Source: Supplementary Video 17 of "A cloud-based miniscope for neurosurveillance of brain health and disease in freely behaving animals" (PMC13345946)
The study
The authors built a head-mounted miniature microscope (CloudScope) that images the mouse cortex through a cranial window, recording fluorescence, blood volume, oxygenation and blood flow over long periods.

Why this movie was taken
It accompanies the method for computing cerebral blood flow (CBF). Under red laser light (670 or 680 nm) the tissue gives a speckle pattern, and CBF is calculated from local speckle contrast within a square pixel neighborhood moved in 1-pixel steps. The same 100 successive raw speckle images are processed with five spatial neighborhoods: a, 3 × 3; b, 5 × 5; c, 11 × 11; d, 51 × 51; e, 101 × 101 pixels. Colour is CBF in arbitrary units, from blue (0) to red (500). Scale bar 500 µm. No clock is printed, and the frame interval, the individual animal and its state (awake or anaesthetised) are not stated for this movie.

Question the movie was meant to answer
How does the size of the spatial neighborhood affect the computed CBF maps, within each map and from frame to frame?

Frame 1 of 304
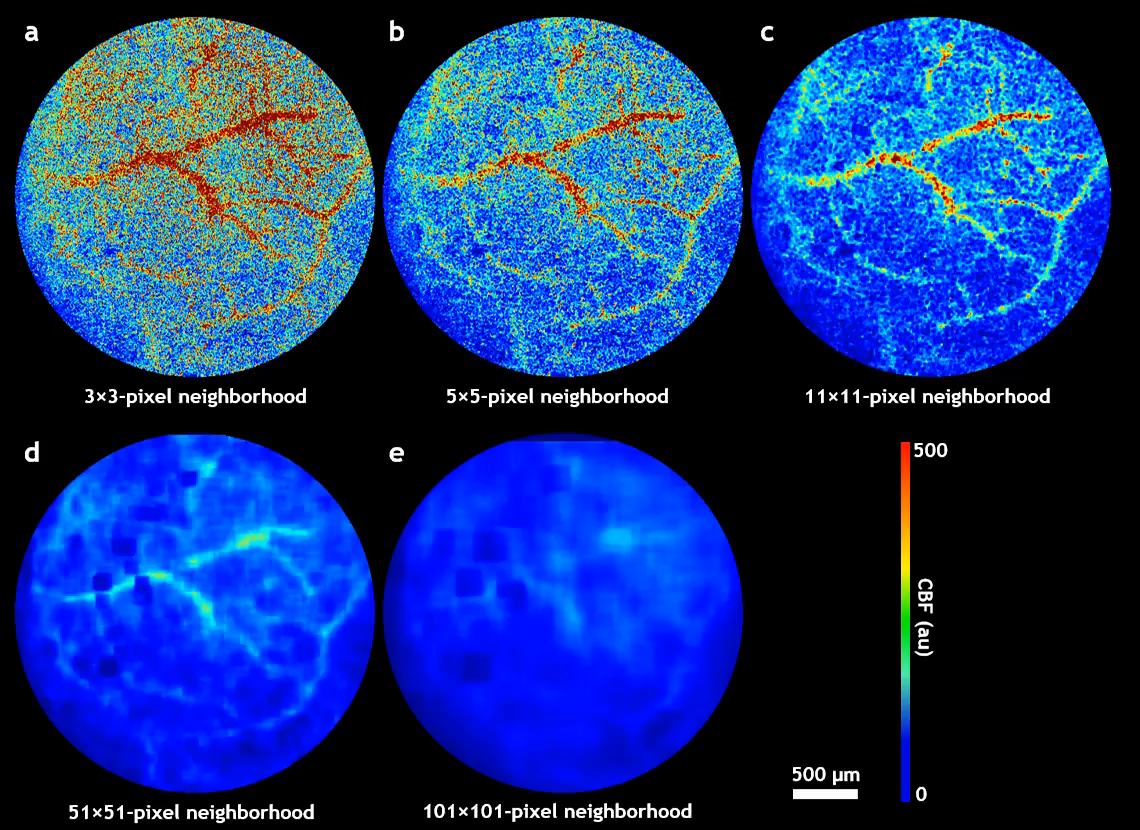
The mouse cortex is fed and drained by pial vessels on its surface, which connect through penetrating vessels to capillaries too fine to resolve here. Moving red blood cells scramble the laser speckle during each exposure, so faster or denser red cell traffic lowers local contrast and gives a higher CBF. The experiment holds this circulation constant, passing the same raw images through five neighborhoods to ask how much of the apparent flow depends on the calculation.

At the start the cortex is perfused. In the 11 × 11 map, a forked trunk carries the strongest flow signal, thinner branches and a long curved vessel carry less, and the tissue between them reads low, probably reflecting slower capillary flow. Flow index alone does not separate arteries from veins, but a tracer bolus in what appears to be the same window (Supplementary Video 4) reaches the curved vessel first and the trunk last. The curved vessel is therefore arterial, and the trunk is a vein whose forks are tributaries.

With 3 × 3 pixels the parenchyma appears grainy and much better perfused, probably because so few, partly correlated pixels underestimate contrast. At 51 × 51 the main vessels stay most distinct and finer branches become wide and faint; at 101 × 101 vessel and tissue flow largely merge. The square low-CBF patches in these two maps are probably static spots raising contrast across a whole neighborhood, rather than ischemic cortex. One frame cannot yet show pulsation or changing flow.

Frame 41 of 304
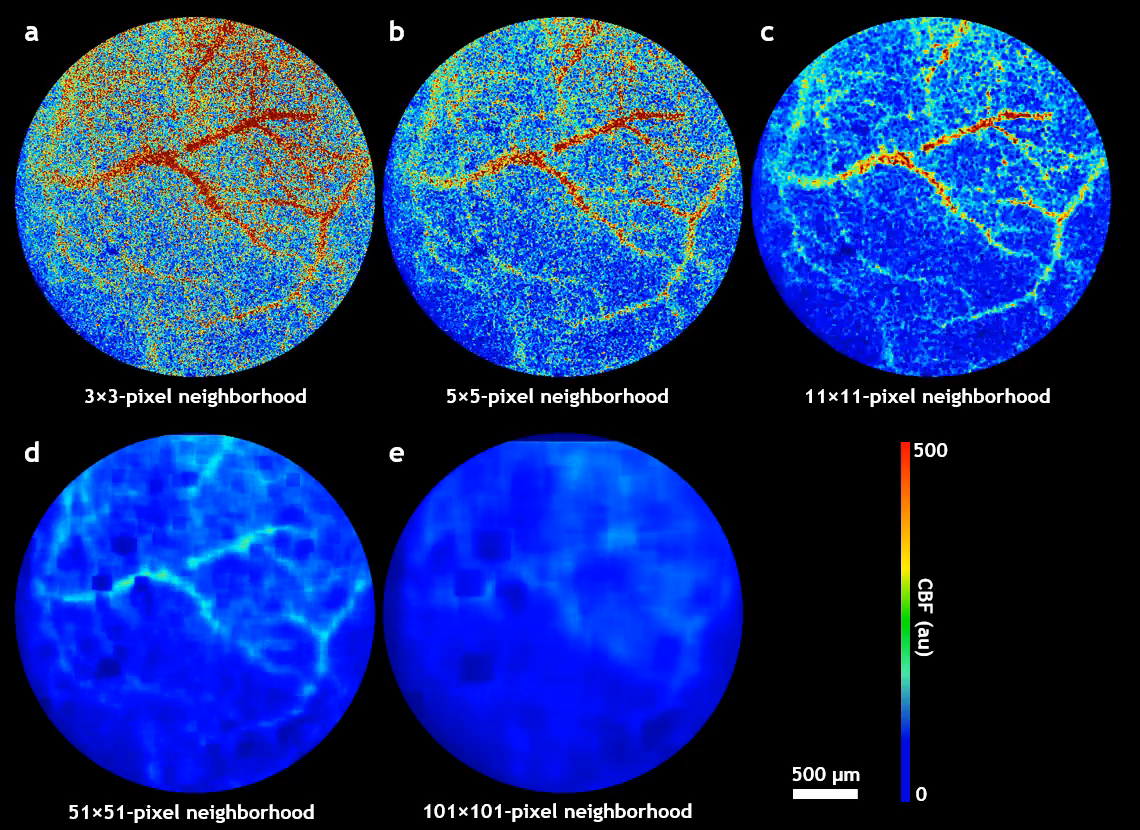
The cortex stays perfused through the same vessels, but its flow index does not hold steady. It rises briefly at least four times, around frames 8, 17, 26 and 38, with quieter states between them, the deepest near frame 20. The first two rises favor the upper tissue, while the last reaches the lower cortex as strongly as the rest. The field has settled again by this frame. The swings survive even at 101 × 101, where averaging thousands of pixels suppresses sampling noise, so the raw speckle itself must be changing. Cardiac pulsation could do this by speeding red cells with each beat. Slight brain movement could too, because it blurs speckle and mimics faster flow in vessels and parenchyma alike. The vessels do not move by more than about 3 µm between images, but speckle can blur with less. Without a frame interval, the two cannot be separated.

The curved artery and its side branch now read higher than at the start, while the trunk's upper fork reads lower at 51 × 51. This is probably moment-to-moment fluctuation rather than rerouted blood. Most of the square low-flow patches stay in place, supporting static spots over ischemia.

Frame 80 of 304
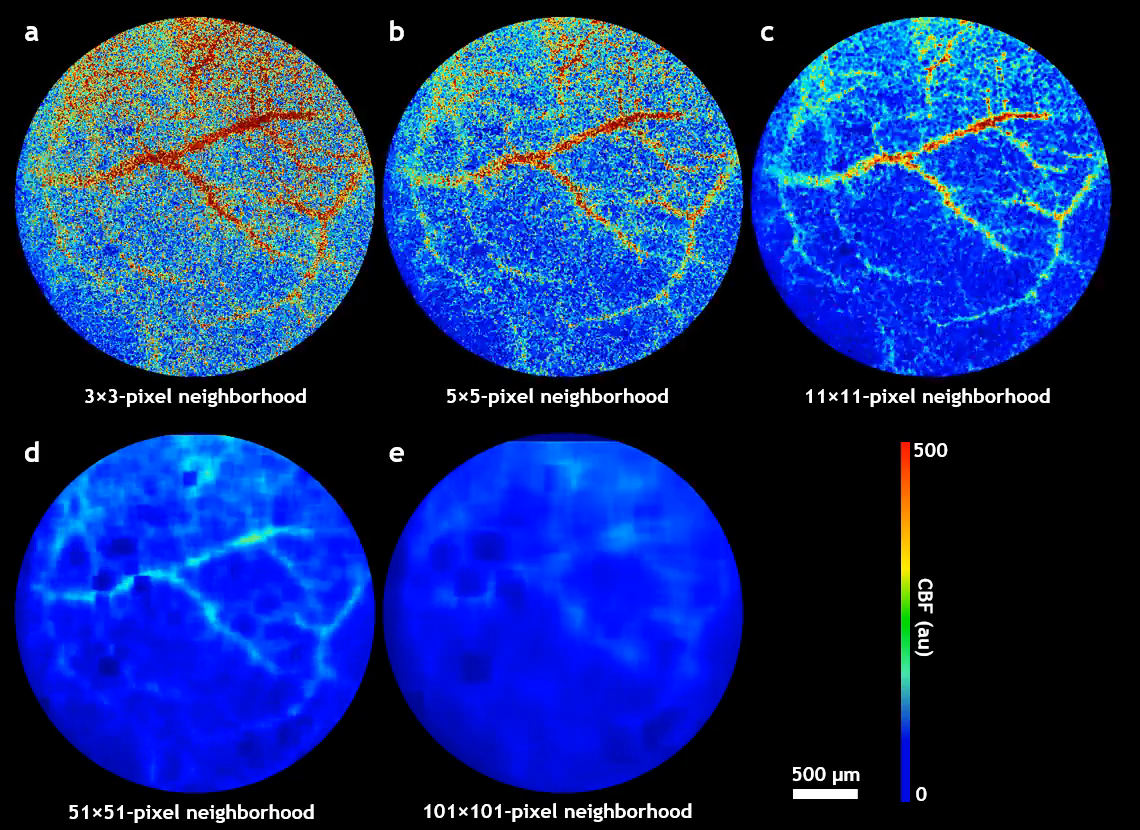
The cortex goes through three more rises in flow index, then falls back until its fine vessels stand out from quiet tissue. The first lifts the upper parenchyma around frame 47 while the lower cortex falls and the curved artery's lower part fades. The second is the strongest so far and lasts three raw images from frame 59, with its peak passing from the upper tissue to the central tissue. The third, around frame 74, again favors the top. Tissue on the two sides of the window rises together at each level, whereas upper and lower tissue often disagree. That is what a brief event across the whole window would produce if the camera exposes rows in sequence, which is not stated. Either a pulse or slight movement could be the event, so the patchiness does not choose between them.

The trunk's upper fork now joins the trunk at 51 × 51 with less of a gap than before, while the curved artery dims, so the earlier imbalance was transient rather than rerouted blood. At 101 × 101 the swing remains visible, but hardly belongs to identifiable vessels.

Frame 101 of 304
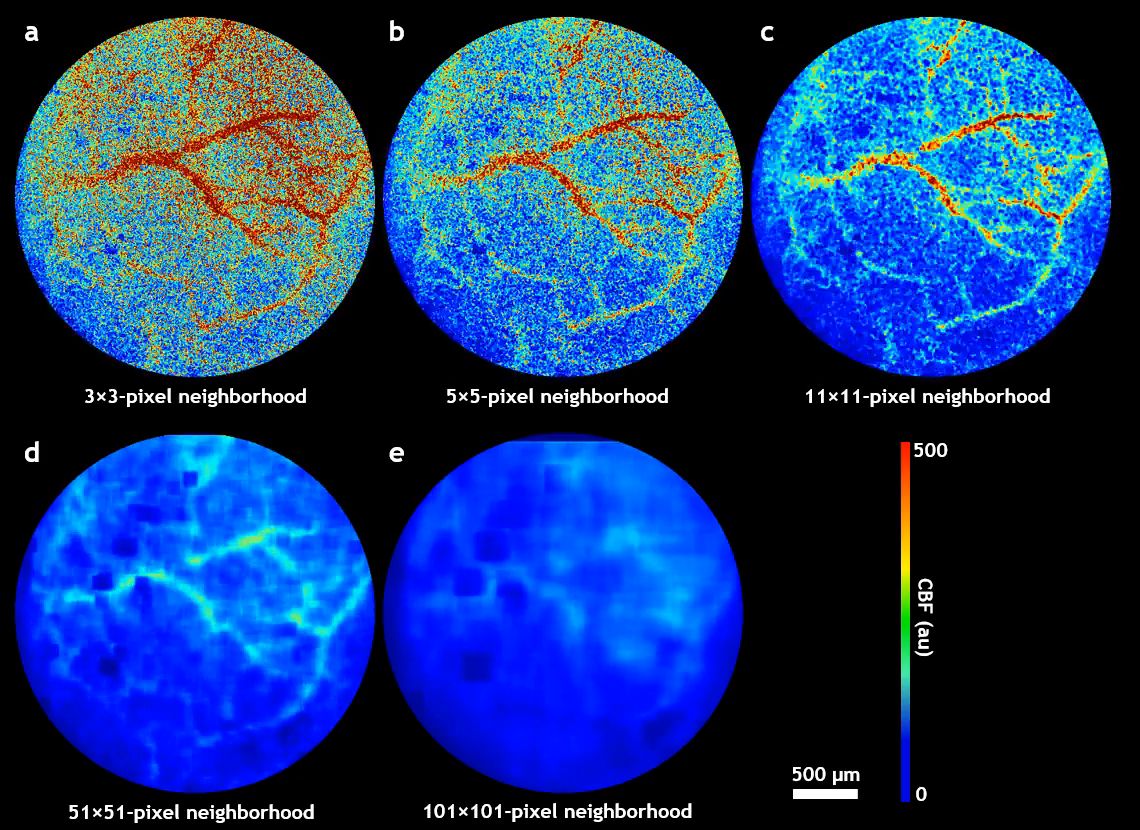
The cortex first repeats its earlier pattern: a brief, modest rise confined to the upper tissue, then a quiet phase in which pial branches stand out from low-reading parenchyma. The flow index then climbs abruptly around frame 95, dips and is raised again at the end. This time the central tissue on the curved artery's side climbs most, and the artery's side branch intensifies along with the tissue around it. The lower-left cortex returns to about its usual level, which is low throughout.

The opposite side of the central cortex rises in the same steps, only less strongly, so the pattern is more like one event with unequal regional gain than a separate local movement. The brightened side branch also means that peaks need not hide small vessels, so a real red cell surge remains possible. Local functional hyperemia cannot be judged without a frame interval.

At 51 × 51 the upper fork again separates from the trunk. The finer maps show a narrow low-index notch there too, but tracer passes straight through this junction in Supplementary Video 4, so it is not a blockage; a static spot or deeper vessel course is more likely. At 101 × 101 the regional rise survives, but largely without its vessels.

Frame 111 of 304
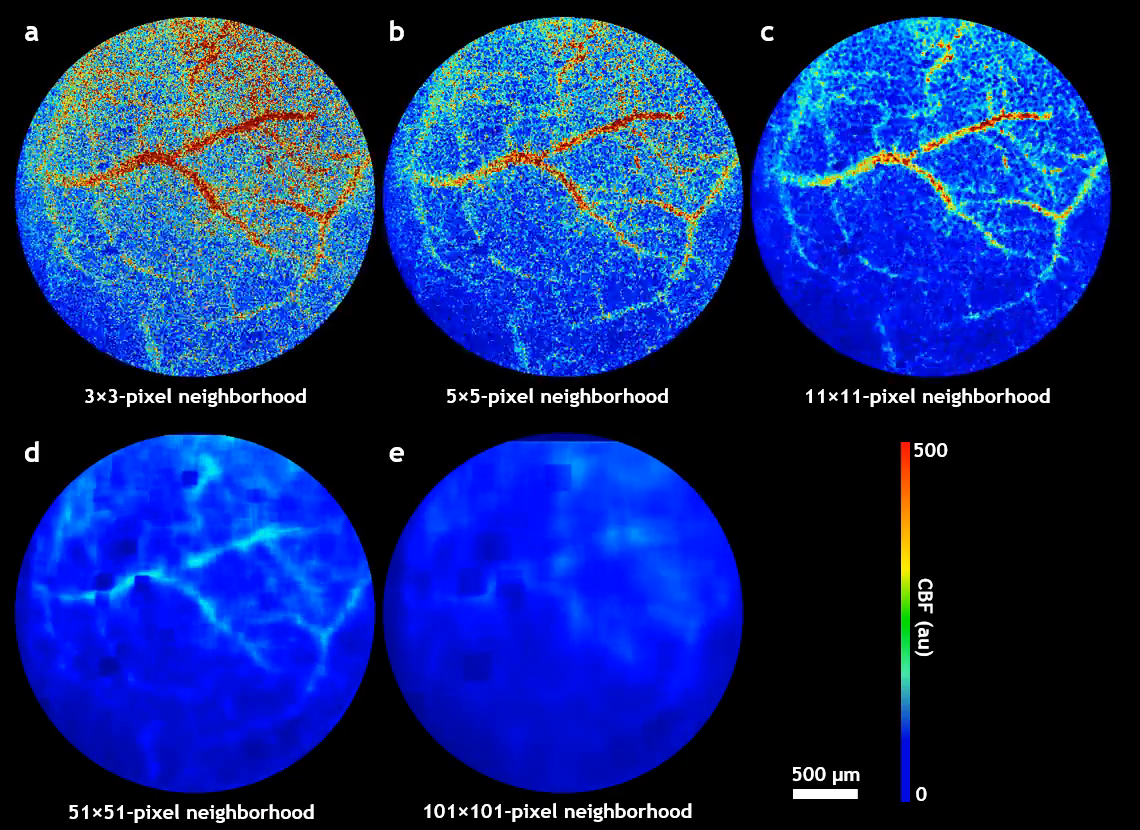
The cortical flow index falls, rebounds and falls again, ending in the quietest state so far. The high signal near the curved artery drops first, leaving a short bright stretch on the trunk's upper fork. The rebound then spreads across the whole window, lifting the central tissue and lower fork, before parenchyma and vessels dim together. The lower cortex drops most, losing about 40% of its signal in one step. In the finer maps, thin pial branches at the left edge now stand out against quieter tissue, while the lower end of the curved artery weakens.

Each raw image is held for three or four movie frames, so these swings occur between successive raw images and only look instantaneous. Their true duration is unknown. Pulsation caught at different phases and movement too slight to displace the vessels both remain possible.

At 51 × 51 and 101 × 101, the square patches stay in place but contrast less as surrounding flow falls, as fixed static spots would.

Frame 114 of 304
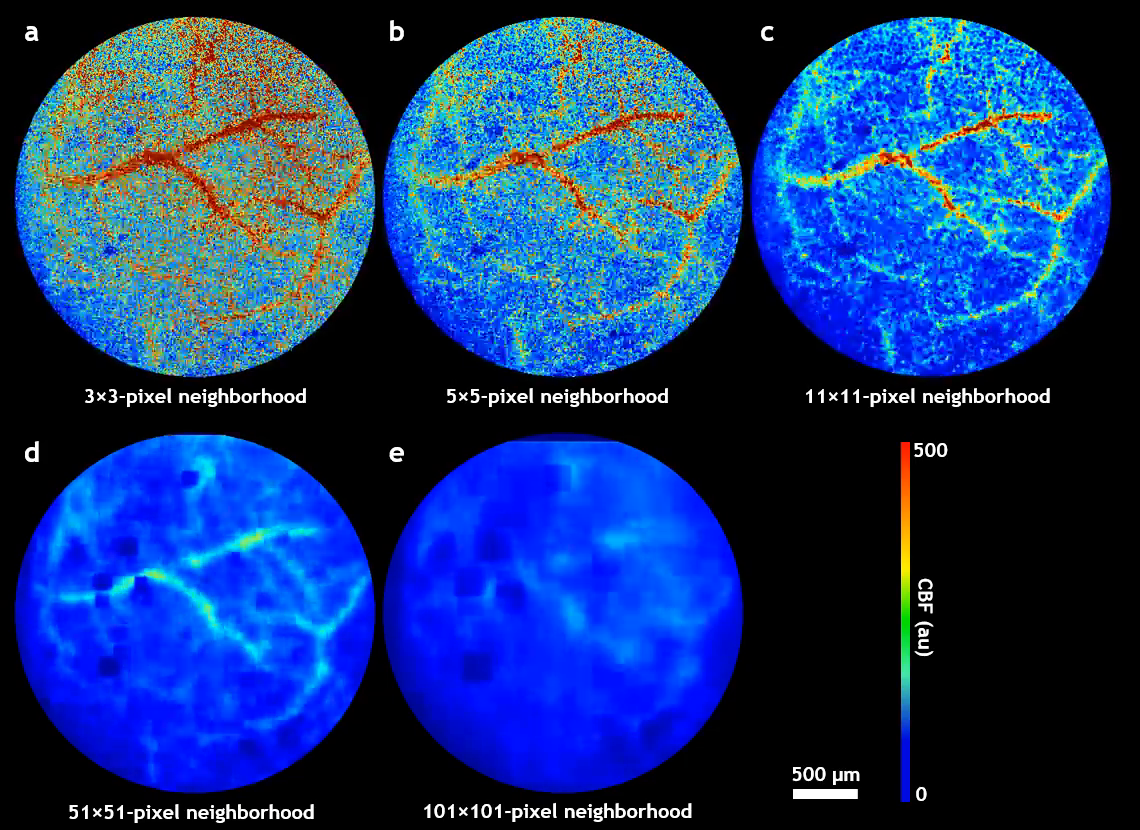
The cortical flow index holds steady while the same raw image is repeated, then rises in a single step by the current frame. The lower cortex gains most, about 70% on the left, including tissue that read low in several earlier peaks; the central tissue gains about a third and the upper tissue only slightly more than a tenth. At 51 × 51 both trunk forks brighten and the curved artery regains the lower arc that had faded, but the veins gain less, in proportion, than the tissue around them.

A pulse that speeds red cells along the pial tree should not favor parenchyma over vessels. A blur added to tissue and vessels alike would, so slight movement fits this step well. A pulse could still contribute, and one step cannot show a cardiac rhythm. The gain that increases steadily from top to bottom also fits a brief event sampled by successive image rows.

In the finer maps, thin left-edge branches sink back into brighter parenchyma. At 101 × 101 the established square patches contrast more as their surroundings rise, as static spots would.

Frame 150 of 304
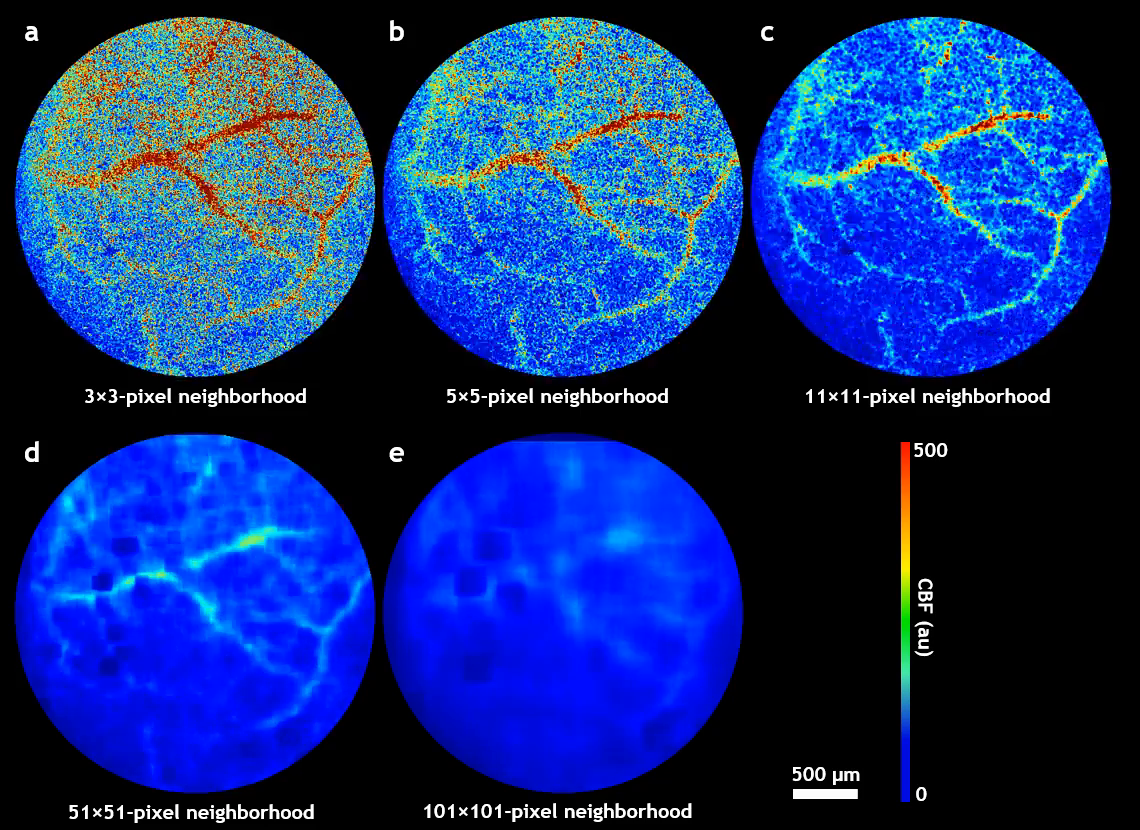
The cortical circulation passes through several uneven swings in flow index. A broad rise at frame 117 is followed by an upper one near frame 123. Near frame 129 the pattern reverses: the lower cortex climbs by about a third in one step, its strongest rise yet, with the curved artery's lower arc, while the upper tissue gains much less. After a quiet phase, two rises near frames 141 and 147 lift the central tissue most, and the cortex falls quiet again. Upper, central and lower tissue can therefore each lead, so no region owns the response. Each time, both sides of the window at that level take part, as expected if image rows sample a brief pulse or movement at different moments.

As parenchymal signal falls, thin pial branches on the left and in the lower cortex become continuous lines at 11 × 11, and the trunk's lower fork can be followed toward the curved artery. These branches were probably perfused throughout and are now simply easier to separate from the tissue.

The square patch beside the top vessel has faded at 51 × 51, while others remain distinct. Fixed spots can vary in contrast with the tissue and speckle around them.

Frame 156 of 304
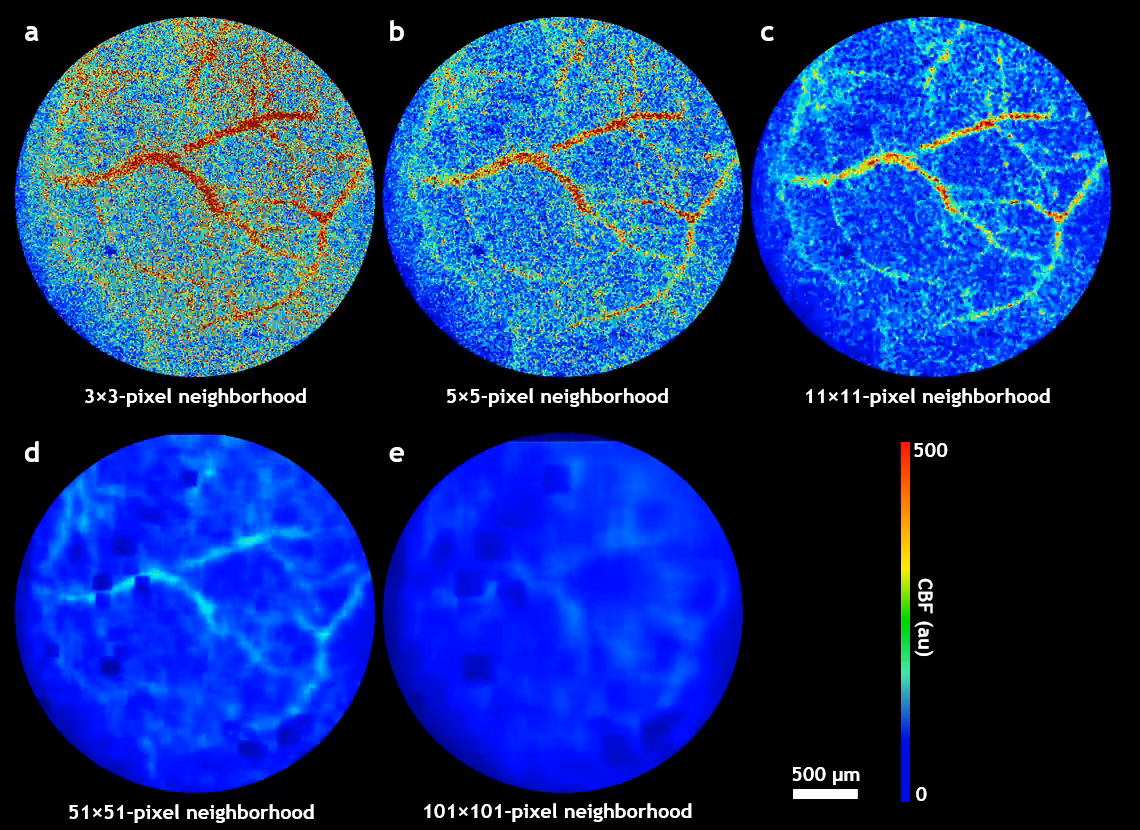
The cortex reverses its flow pattern over only two changes of raw image. The upper parenchyma and top vessel rise slightly first while the curved artery dims. The upper tissue then drops by about 15%, while the lower cortex climbs by more than a quarter on both sides of the window and the central tissue by only about 5%. The curved artery, its lower arc and its junction with the side branch strengthen with it. At 51 × 51 the trunk's upper fork loses its brightest stretch.

Vessels and nearby tissue rise together, and tissue at one level behaves alike from side to side, so the order runs from upper to lower rows rather than toward one vessel. A pulse or slight movement sampled by sequential rows would look like this; blood redistributed between halves of one bed is unlikely. Fine left-side branches fade into brighter tissue, which need not mean they lost flow.

The patch beside the top vessel returns where it had faded, as a fixed spot with varying contrast would. Another, in the lower-left cortex, coincides with a small low-flow spot at finer scales.

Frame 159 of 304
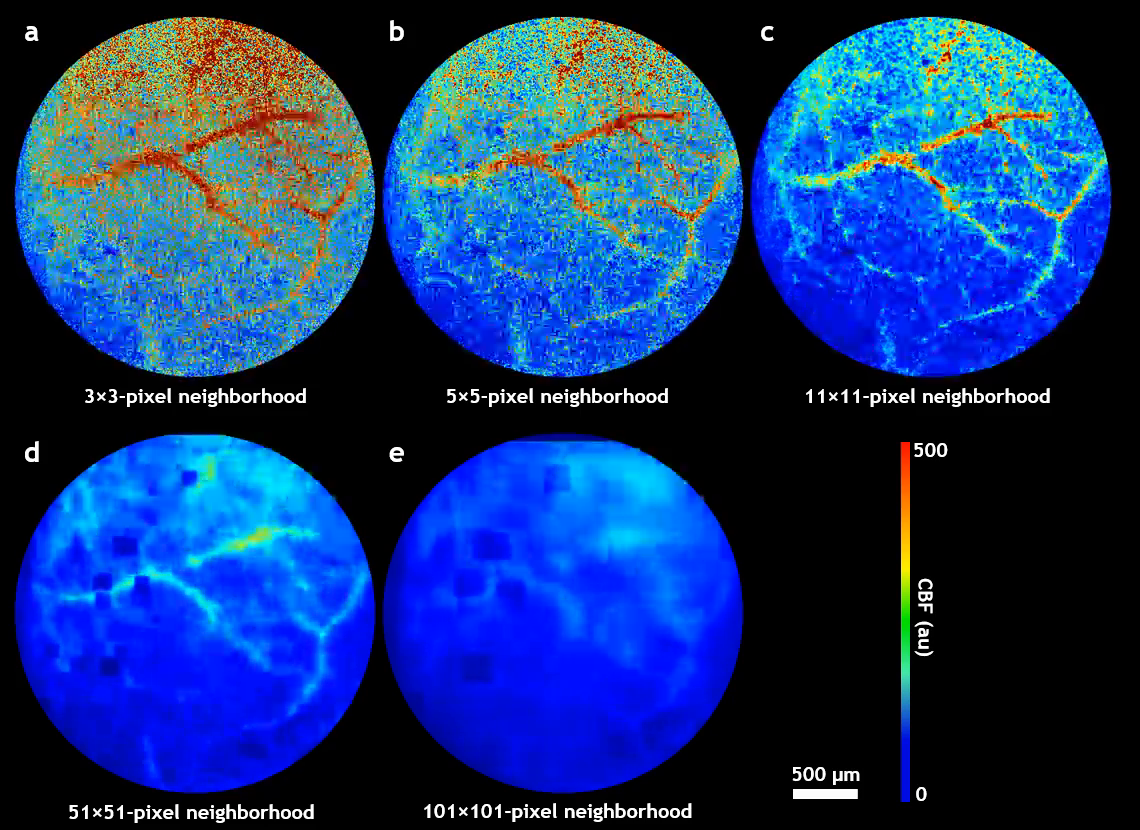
The cortical flow index holds still while one raw image repeats, then splits sharply in a single step. The upper parenchyma, top vessel and trunk's upper fork climb, and the fork becomes the strongest stretch at 51 × 51. The lower cortex falls by about a quarter or more, and the curved artery's lower arc fades. The contrast survives at 101 × 101, so it is not sampling noise, although compression in the finer maps makes small lower branches unreliable here.

Opposite changes within one step are unlikely to mean redistributed blood. The raised region spans the upper field from side to side, and the lowered region does the same below it. If the camera exposes rows in sequence, which is not stated, a brief heartbeat or whole-brain movement would mark only part of each image in just this way. Separate movement of local tissue is not needed to explain it.

The square patches contrast more in the upper-left tissue and less in the quieter lower cortex, again as static spots would.

